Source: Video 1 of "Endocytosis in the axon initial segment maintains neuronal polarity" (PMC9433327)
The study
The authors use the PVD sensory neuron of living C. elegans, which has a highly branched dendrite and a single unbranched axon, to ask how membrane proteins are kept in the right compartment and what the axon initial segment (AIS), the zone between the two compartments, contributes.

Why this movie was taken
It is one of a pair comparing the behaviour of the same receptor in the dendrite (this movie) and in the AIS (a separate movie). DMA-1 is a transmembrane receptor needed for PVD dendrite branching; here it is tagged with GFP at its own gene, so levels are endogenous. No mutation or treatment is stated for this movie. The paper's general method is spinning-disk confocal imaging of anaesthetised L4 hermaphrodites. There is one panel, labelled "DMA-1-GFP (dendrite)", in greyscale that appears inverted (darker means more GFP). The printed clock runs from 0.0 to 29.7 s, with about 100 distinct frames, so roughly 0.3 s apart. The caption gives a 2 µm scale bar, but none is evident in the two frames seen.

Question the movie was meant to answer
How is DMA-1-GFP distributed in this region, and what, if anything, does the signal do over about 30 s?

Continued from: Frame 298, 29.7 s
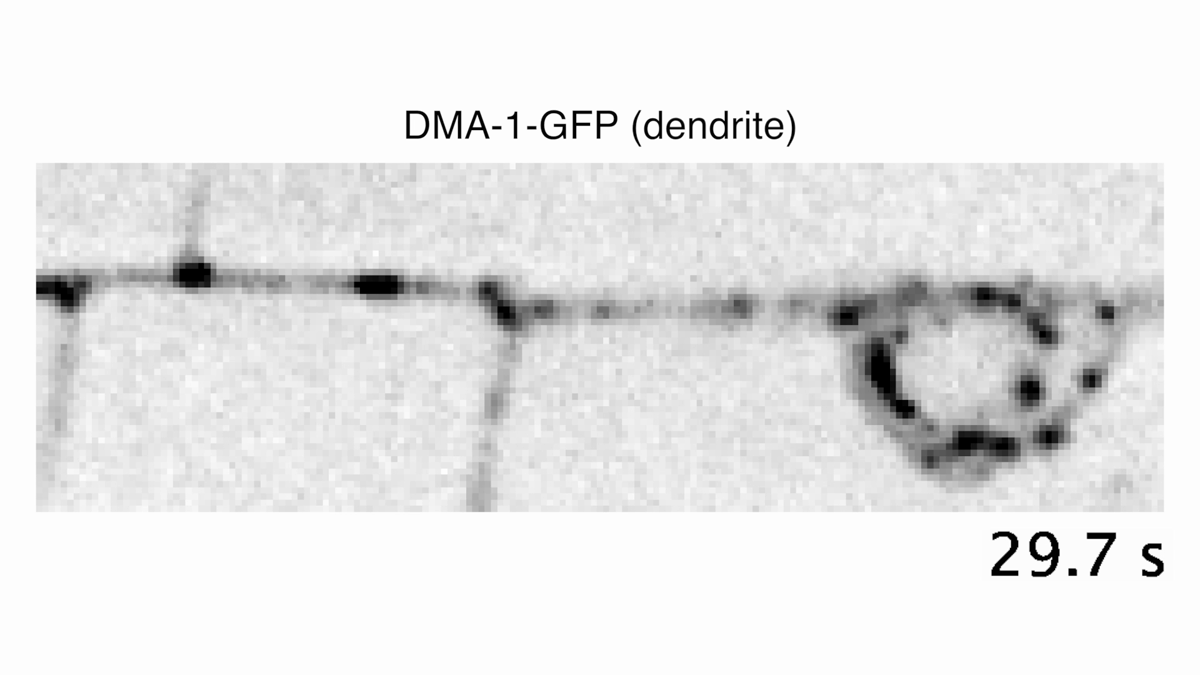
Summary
PVD supplies its dendrite with DMA-1, a branching receptor made in the cell body and, from other work, carried in vesicles, inserted into the membrane and partly recycled. Here DMA-1-GFP forms dense stores around the probable nucleus, at branch points and along the main dendrite, over a weaker continuous signal that is probably surface receptor. Smaller puncta move in bursts. The clearest run leaves the store beyond the first branch point by 1.2 s, reaches the second by 3.3 s, and its signal emerges beyond that junction by 5.4 s. A carrier on the soma edge slows at the corner by 3.6 s, appears to split and sends one part into the process opposite the main dendrite by 5.4 s. A soma store feeds the same route around 7 s, and later carriers stall near the corner. The soma store by the main dendrite fades gradually and is weak by 15 s. Beside the nucleus, a bar extends and shortens repeatedly, then separates in two around 18 s. The outermost branch point gains DMA-1 mainly between 16.5 and 19 s, after cargo moves out from the second. Small puncta enter the side branch at the first branch point, most clearly at 21.6–23.4 s. The store between the first two branch points persists throughout.

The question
The movie answers this largely. DMA-1-GFP is abundant in the soma and main dendrite as bright puncta over a weaker continuous signal, with mostly faint, continuous signal and occasional puncta in side branches. Its behaviour is also clear: carriers move, pause, split, merge and reverse while larger stores remain. The best evidence is the run between branch points (1.2–5.4 s), the run to and beyond the corner (0.3–5.4 s) and the separation beside the nucleus (17.7–18.6 s). Traffic is two-way: a midway punctum moves outward, back and outward again between 12 and 23 s. This fits motile vesicles or endosomes, but compartment identity and motors are unlabelled. In other work most overexpressed DMA-1::GFP puncta carried the late-endosome marker RAB-7 (PMC4669152), so many may be endosomes. In the companion AIS movie, the DMA-1-GFP puncta keep their positions for 60 s, a strong contrast with these runs, though each movie shows one neuron. Diffusion of surface receptor cannot be measured here.

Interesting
First, several carriers stop near the soma corner, some splitting before moving on, and one slips back about its own width before resuming. The corner may be a tether or track-switching site. I am moderately sure of the repeated stops, less sure of the cause. Imaging more neurons with labelled microtubules, then perturbing motors, would test it.

Second, the store beside the nucleus repeatedly lengthens before a round punctum separates, which stays distinct to 29.7 s. This could be tubule-based sorting from an endosome or Golgi. I am fairly sure of the shape change and moderately sure of fission. Faster volumetric imaging with RAB and Golgi markers would identify the compartment and exclude focus changes.

Third, DMA-1 at the outermost branch point rises by about a third at 16.5–19 s as signal just inside it falls, while the first branch point's centre loses about a third near 21 s. Branch points may be local depots that receive cargo and pass it on, including into side branches. Bleaching cannot raise a signal, but focus could contribute, so my confidence in the depot idea is low to moderate. Photoconverting DMA-1 at one branch point, or bleaching it and following recovery, would show where its receptor comes from and goes.

